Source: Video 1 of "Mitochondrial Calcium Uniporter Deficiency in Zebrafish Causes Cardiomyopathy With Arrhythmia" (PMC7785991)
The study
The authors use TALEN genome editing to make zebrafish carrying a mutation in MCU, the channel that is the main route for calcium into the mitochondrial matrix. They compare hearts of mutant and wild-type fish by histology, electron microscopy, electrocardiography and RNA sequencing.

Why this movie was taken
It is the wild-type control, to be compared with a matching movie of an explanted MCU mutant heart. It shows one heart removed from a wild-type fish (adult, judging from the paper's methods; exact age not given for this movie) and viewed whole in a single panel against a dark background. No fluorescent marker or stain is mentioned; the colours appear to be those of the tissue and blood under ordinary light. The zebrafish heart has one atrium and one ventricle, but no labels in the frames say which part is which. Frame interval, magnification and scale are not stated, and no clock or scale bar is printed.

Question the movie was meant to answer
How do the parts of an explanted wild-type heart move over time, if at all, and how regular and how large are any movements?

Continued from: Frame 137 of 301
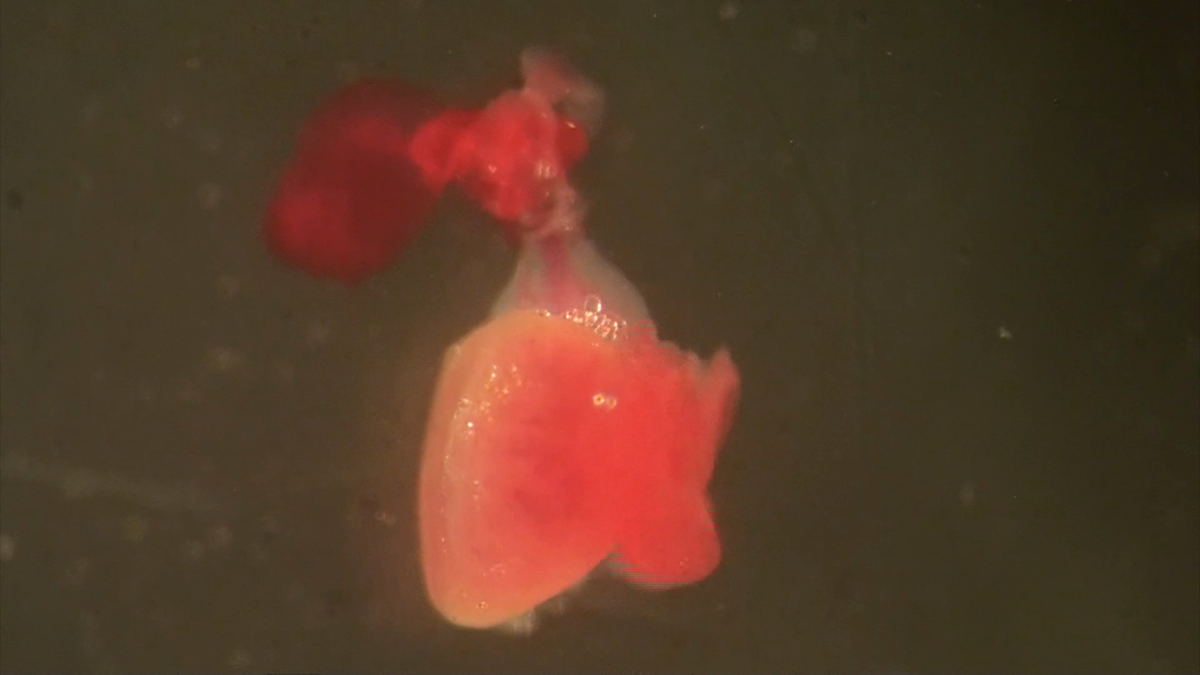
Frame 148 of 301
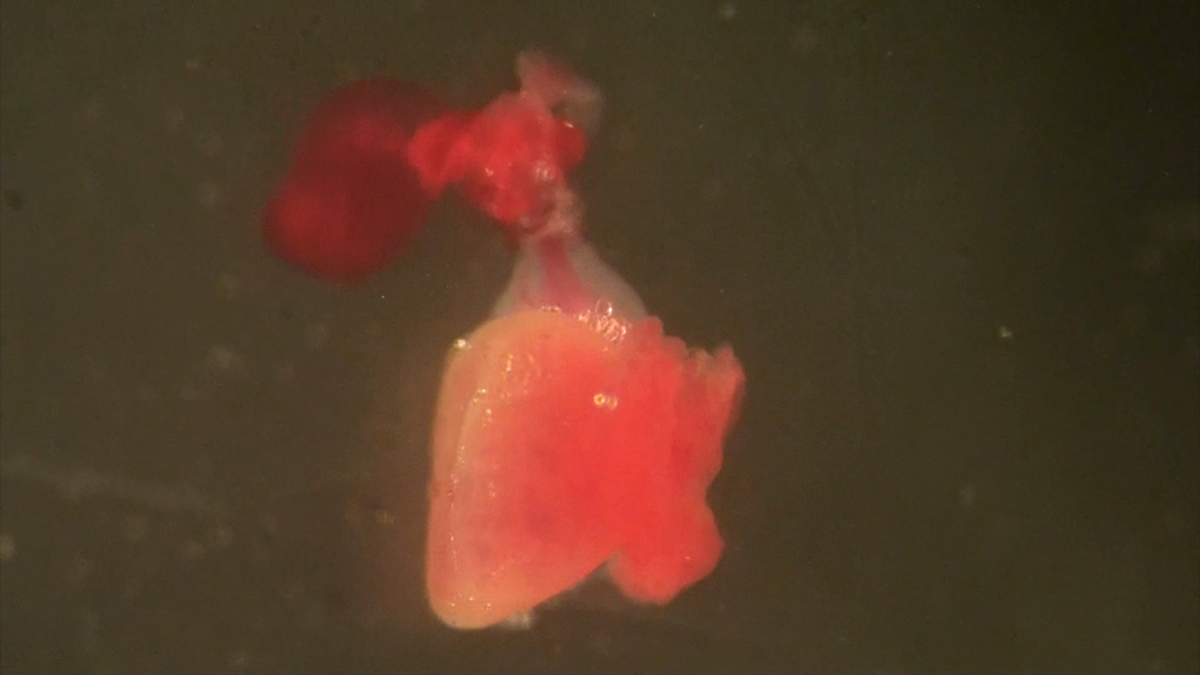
The fifth beat runs through both chambers in the same order, so atrioventricular conduction stays one-to-one over every beat seen so far. The atrium is shortest around frame 139, with its lower lobe lifted and its upper lobes drawn down off the bulbus. It has half loosened by 141 and mostly re-spread by 143. The ventricle bulges at 138, while the atrium is pulling, but its outer wall is already moving inward at the atrial peak and is most drawn in around 146 to 148. The part near the bulbus and the middle lead, while the wall near the tip stays pushed out until about 147, perhaps because blood is pressed toward it or the chamber tilts. The dark central patches stay deep until about 142, then fade, probably as muscle strands press together and displace blood.

The atrium thus refills while the ventricle holds tension. In intact fish, ventricular contraction inside the pericardium can help draw venous blood into the atrium. In this explant, elastic recoil, residual blood or backflow through the atrioventricular valve are likelier sources, and the frames cannot separate them. The blood column in the bulbus widens by about a tenth while the ventricle is shortened, as in the second beat, although the bulbus as a whole does not swell. A small ejection is therefore likely, but its volume cannot be read.

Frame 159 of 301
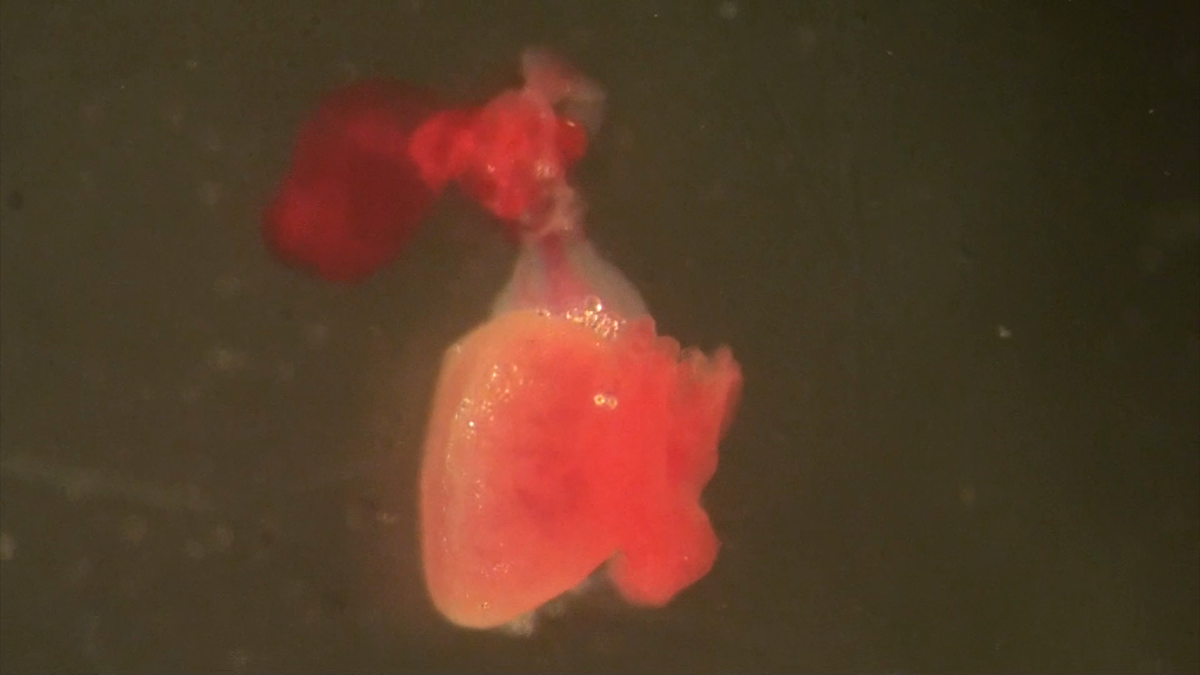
The ventricle relaxes from its fifth beat on the same schedule as before, so the regularity extends to how long tension lasts and how it decays. Its outer wall stays drawn in until about frame 149, is half recovered by 152 and back at its resting line by about 155, some 18 frames after this atrial squeeze began; it then holds to 159. Recoil thus takes about six frames. Shortening began abruptly, with half the inward movement done in about three frames, but crept on for several more before its plateau. Calcium release probably switches on crossbridges quickly and the action potential then sustains them, while relaxation has to wait for repolarization, calcium removal and crossbridge detachment.

The wall nearer the bulbus lets go about two frames before the middle of the wall, as it had also led in shortening. The ventricle widens mainly across its middle, while its length from bulbus to tip changes by only about 2%. The dark central patches deepen as it does so, again suggesting that blood re-enters the spaces of the spongy muscle.

The atrium makes no new squeeze; its outer edge shifts only slightly inward, as in earlier diastoles, which fits either passive emptying or displacement by the ventricle.

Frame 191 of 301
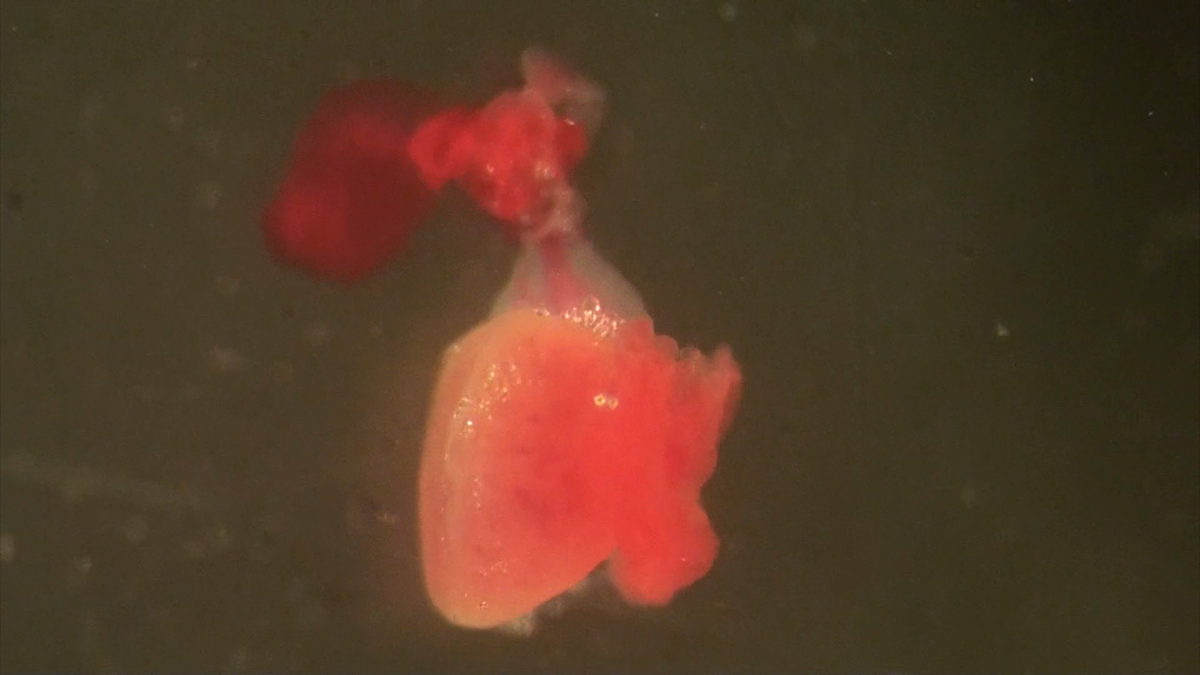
The heart completes a sixth coupled beat and returns to almost the same relaxed state, with no sign of weakening. Both chambers rest through frame 170. By frame 175 the atrium's lower lobe is lifted and its upper lobes are drawn off the bulbus, while the ventricle's outer wall is already starting to flatten. This places onset between those frames, as a cycle of about 34 frames predicts.

Atrial tension therefore briefly overlaps early ventricular shortening: the atrioventricular delay staggers activation without letting the atrium relax fully first. By frame 180 the atrium has re-spread and its dark edge patch is back, while the ventricle stays drawn in; it widens through 186 and has largely filled out by 191.

The matching resting outlines at 159 and 191 argue against progressive ventricular dilation or residual contracture. Probably the myocytes still make enough ATP to clear calcium and detach crossbridges each cycle, although this interval is too short to test endurance.

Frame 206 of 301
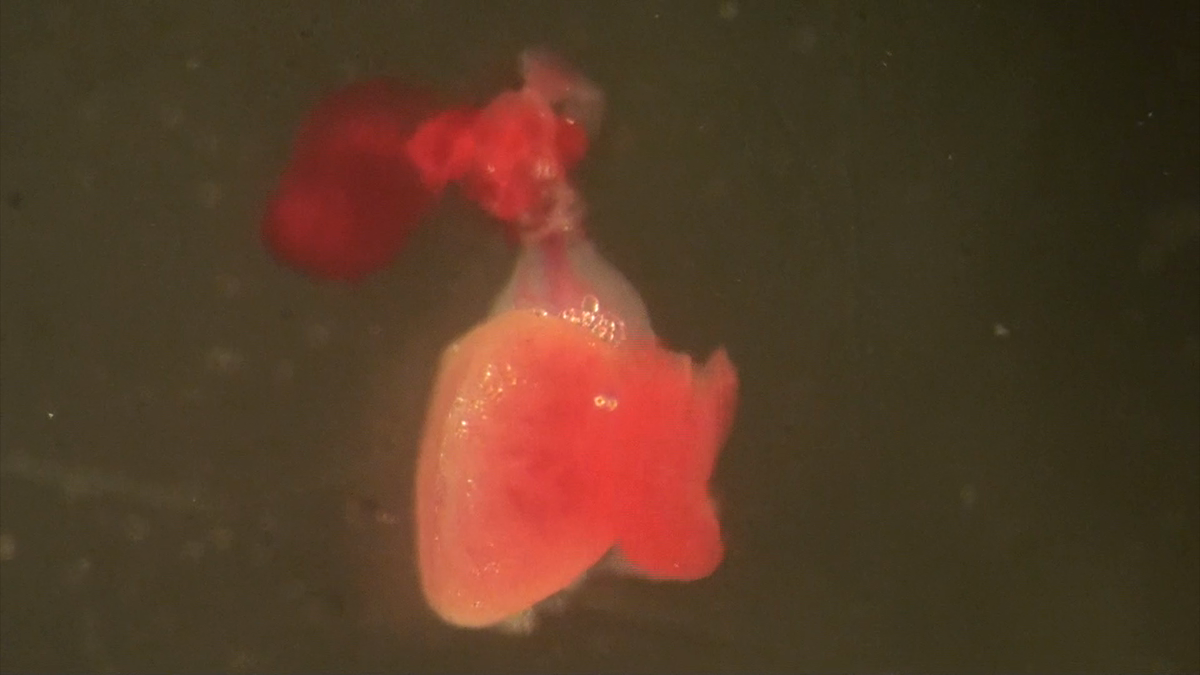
The pacemaker starts a seventh atrial beat after another quiet diastole, and this squeeze again seems to fill the ventricle. Both chambers barely move from frame 191 through 203. By 206 the atrium's lower border has lifted and its upper lobes have dropped off the bulbus base, with onset near 205. The six cycles so far have each lasted close to 34 frames, differing by less than one frame.

The atrium shortens mainly lengthwise: its two ends converge, while the lower lobe's outer edge is pushed slightly outward. Its wall muscle probably gathers the sac toward the atrioventricular opening. As it does so, the dark edge patch disappears, the ventricle's outer wall bulges slightly and its central patches spread, as at frame 104. That repeat strengthens the reading of atrial filling, although mechanical pushing remains possible. The ventricle has not visibly shortened, as expected while the impulse is still delayed at the atrioventricular canal.

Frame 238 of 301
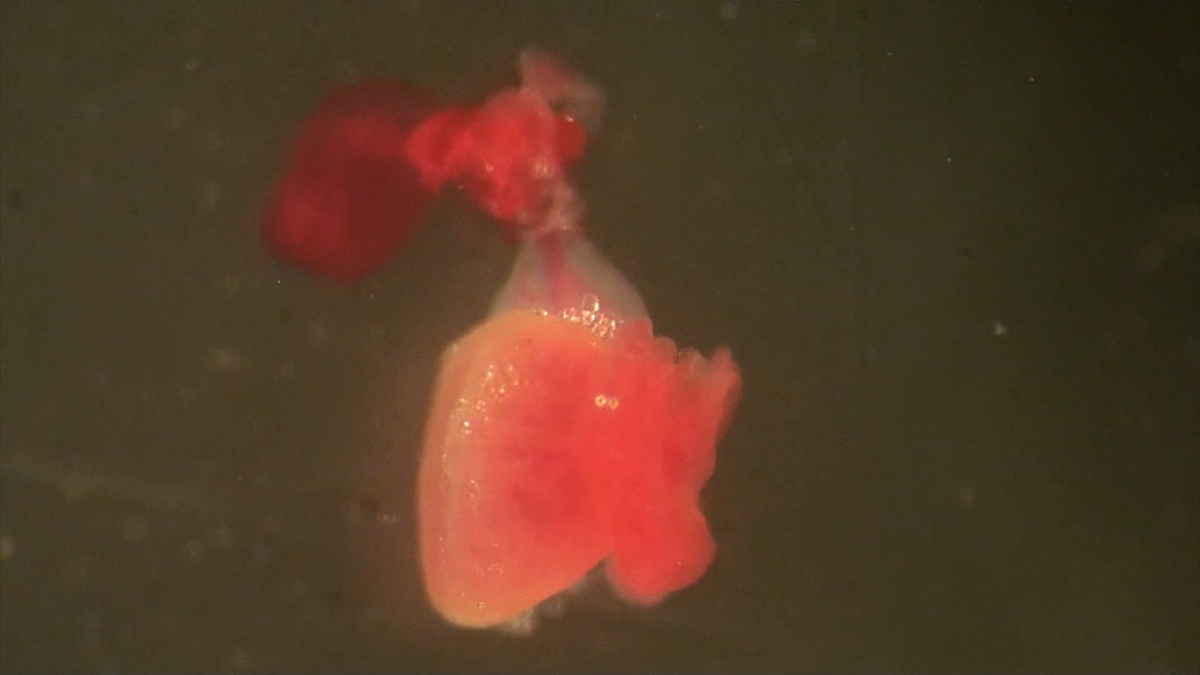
The pacemaker completes a seventh coupled beat and triggers an eighth by frame 238. The atrium has largely re-spread by 211 while the ventricle's outer wall is drawn in; that wall stays flattened at 217, widens by 222 and has settled by 227, as in earlier beats. Both chambers then rest through 233. Counting from frame 1, seven cycles span about 237 frames, still close to 34 each, with no sign of a dropped beat or progressive slowing.

The new squeeze is caught very early. Motion combing marks only the tip of the atrium's lower lobe, while the upper lobes remain spread and the dark edge patch persists. Contraction may therefore begin near that lobe and spread toward the bulbus; at frame 41 the lower lobe had also re-spread first. That would fit an impulse entering the atrium near its lower end, but the venous inlet is not identifiable, and a free tip may simply reveal movement sooner than lobes held against the bulbus.

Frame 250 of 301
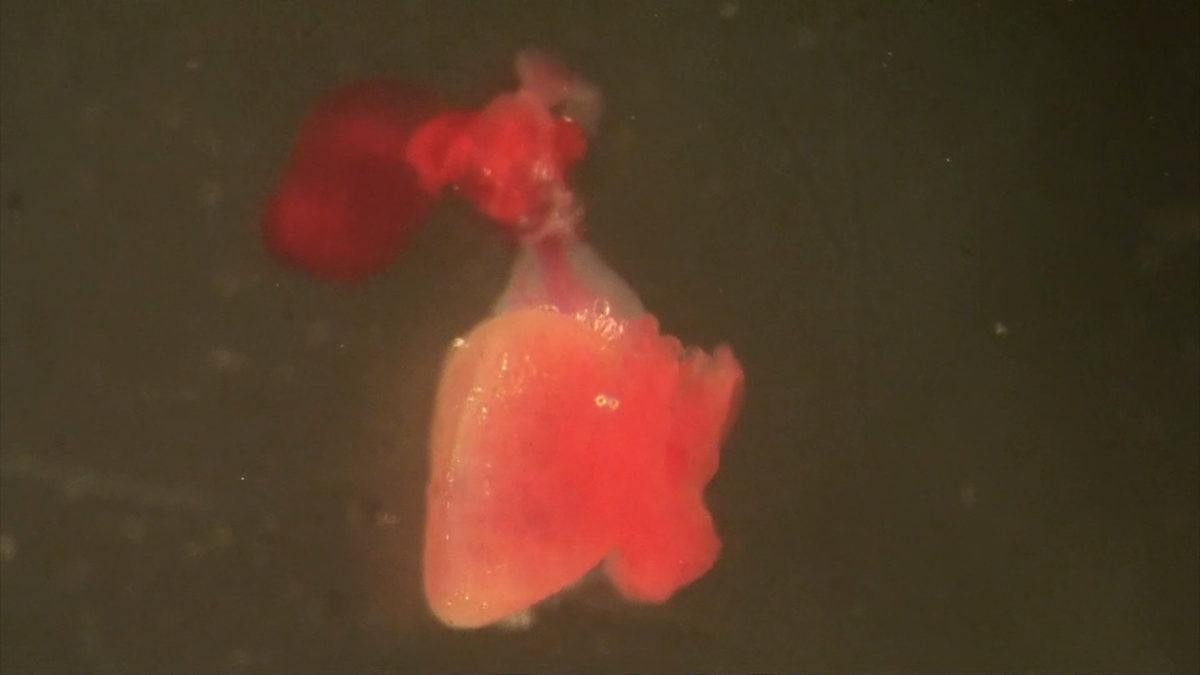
The eighth beat crosses into the ventricle, and atrial muscle again shortens and relaxes first at its lower end. The lower lobe is fully lifted by frame 240, while the lobes beside the bulbus still move down slightly until 242. By 244 the lower lobe has re-spread, but those upper lobes recover only by 246. This repeat of the frame 41 pattern strengthens the idea that activation spreads toward the bulbus, although uneven attachment or load could produce the same order.

The ventricle stays rounded at 240, flattens its outer wall by 242 and holds tension through 250, its central patches fading. Meanwhile, the atrium's dark edge patch returns and its outer edge lies slightly beyond its pre-beat position. Paired with the inward drift seen in earlier diastoles, this probably reflects the atrium refilling during ventricular contraction and then emptying passively, though tilting of the chambers remains possible.

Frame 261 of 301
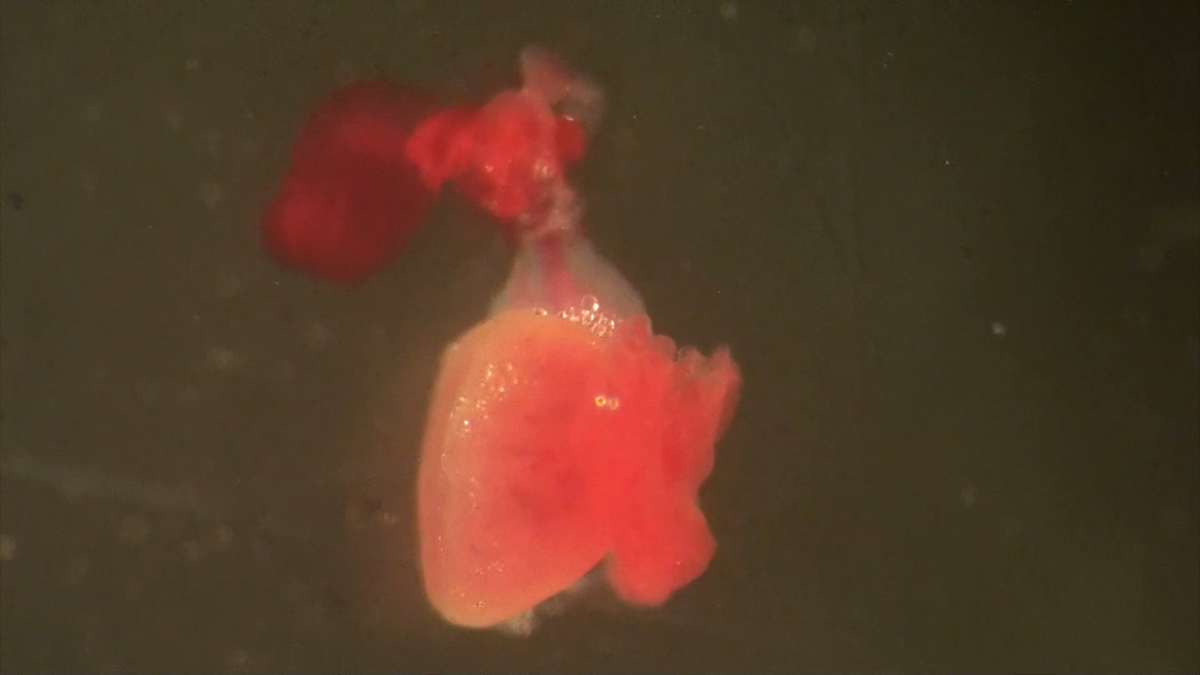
The ventricle relaxes from its eighth beat on the familiar schedule, so this wild-type heart's recovery phase remains as repeatable as its rhythm. Its outer wall stays drawn in through about frame 252, is half recovered by 254 and back at its resting line by 256 to 257, about 18 frames after this atrial squeeze began, then stays still to 261. The central patches darken again as the wall slackens, as in earlier diastoles.

The base of the bulbus broadens slightly as the ventricle widens, probably because the moving ventricular base stretches it. Inside, though, the blood column that was widened during ventricular contraction narrows again. This fits a small volume that entered the bulbus and left or fell back, though the stretching makes the column's width an uncertain measure.

The atrium makes no new squeeze. Its lower lobe's outer edge drifts inward, but its lower border also moves slightly down, so the lobe is at least partly tilting or being displaced. This weakens my passive-emptying reading at frame 250 without excluding a small flow into the ventricle.

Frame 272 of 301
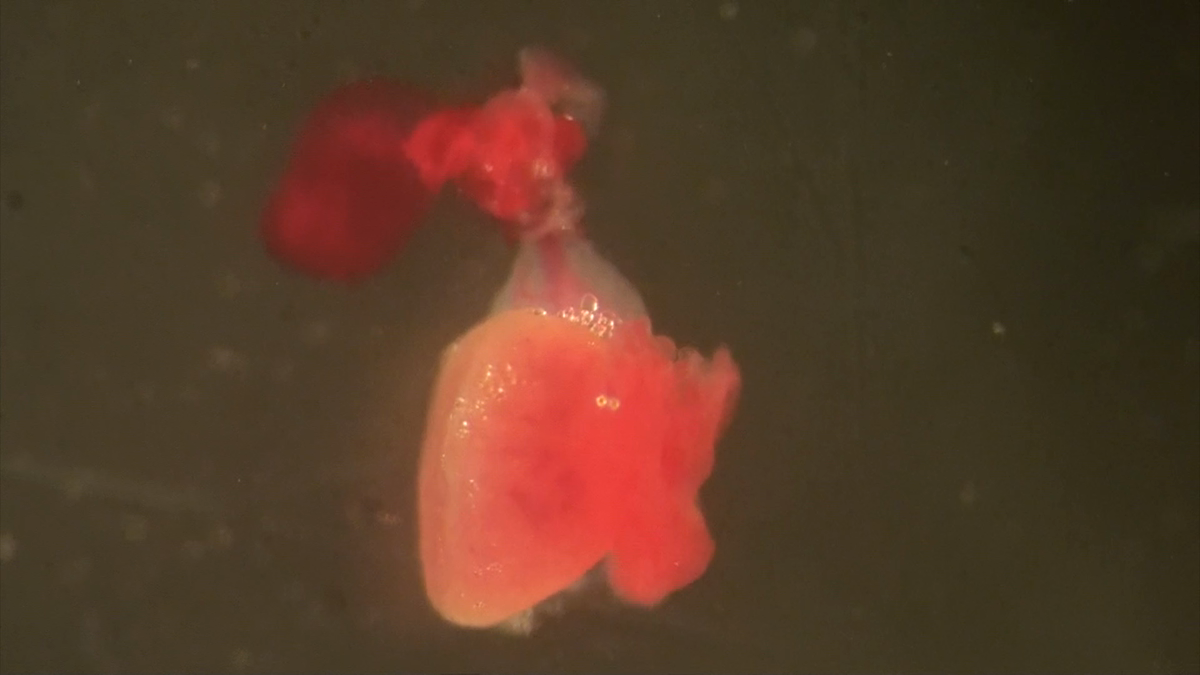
The heart rests through its eighth diastole, and neither chamber contracts again by frame 272. The ventricle holds its rounded outer wall and dark central patches. The atrium stays spread with its dark edge patch, and its lower lobe settles only a little further inward and down, too little to be a squeeze. The eighth atrial beat was caught at onset near frame 238, so at about 34 frames per cycle the ninth is due about now; its absence at 272 does not yet show slowing.

This quiet matters as much as the beats: no extra twitches or local quivering appear, so stray calcium release is probably too weak to trigger visible contraction. In zebrafish embryos lacking the cardiac sodium–calcium exchanger, calcium-overloaded hearts quiver chaotically, and boosting MCU restores more regular beating. Mitochondrial uptake may therefore help suppress stray calcium signals, but this wild-type movie alone cannot show that it does so here.

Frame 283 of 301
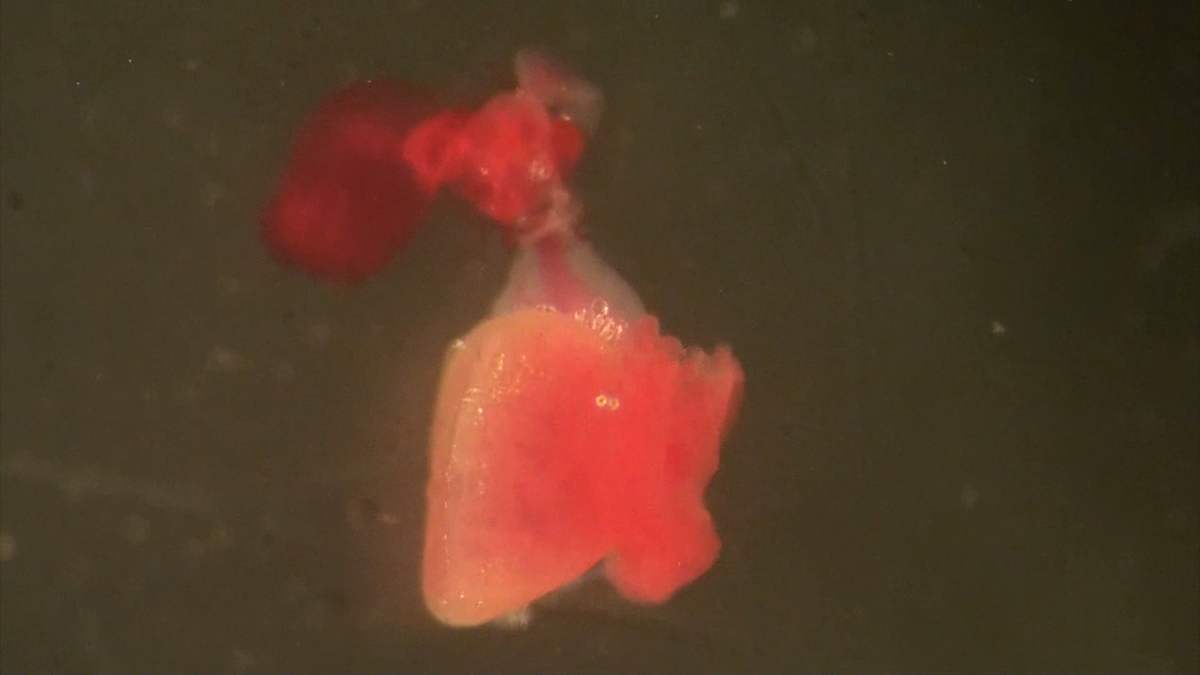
The pacemaker delivers the ninth atrial beat on time, and the ventricle answers again. Onset falls between frames 272 and 274, so the quiet at 272 was the end of normal diastole. Eight cycles since frame 1 have averaged about 34 frames each.

At 274 the atrium is already short, while the ventricle bulges slightly and its central patches darken, again suggesting a late filling boost. The ventricle's outer wall starts to flatten by 276 to 277, before the atrium has let go, and stays drawn in through 283 as the patches fade. The lower lobe begins to drop at 277 while the lobes beside the bulbus are still held down, a third sign that the lower end leads.

Atrial and ventricular shortening look as strong as in earlier beats. Probably steady diastoles let the reticulum reload similar amounts of calcium before each release. Mitochondrial uptake through MCU may help support the ATP supply behind that reloading, but the movie cannot test this.

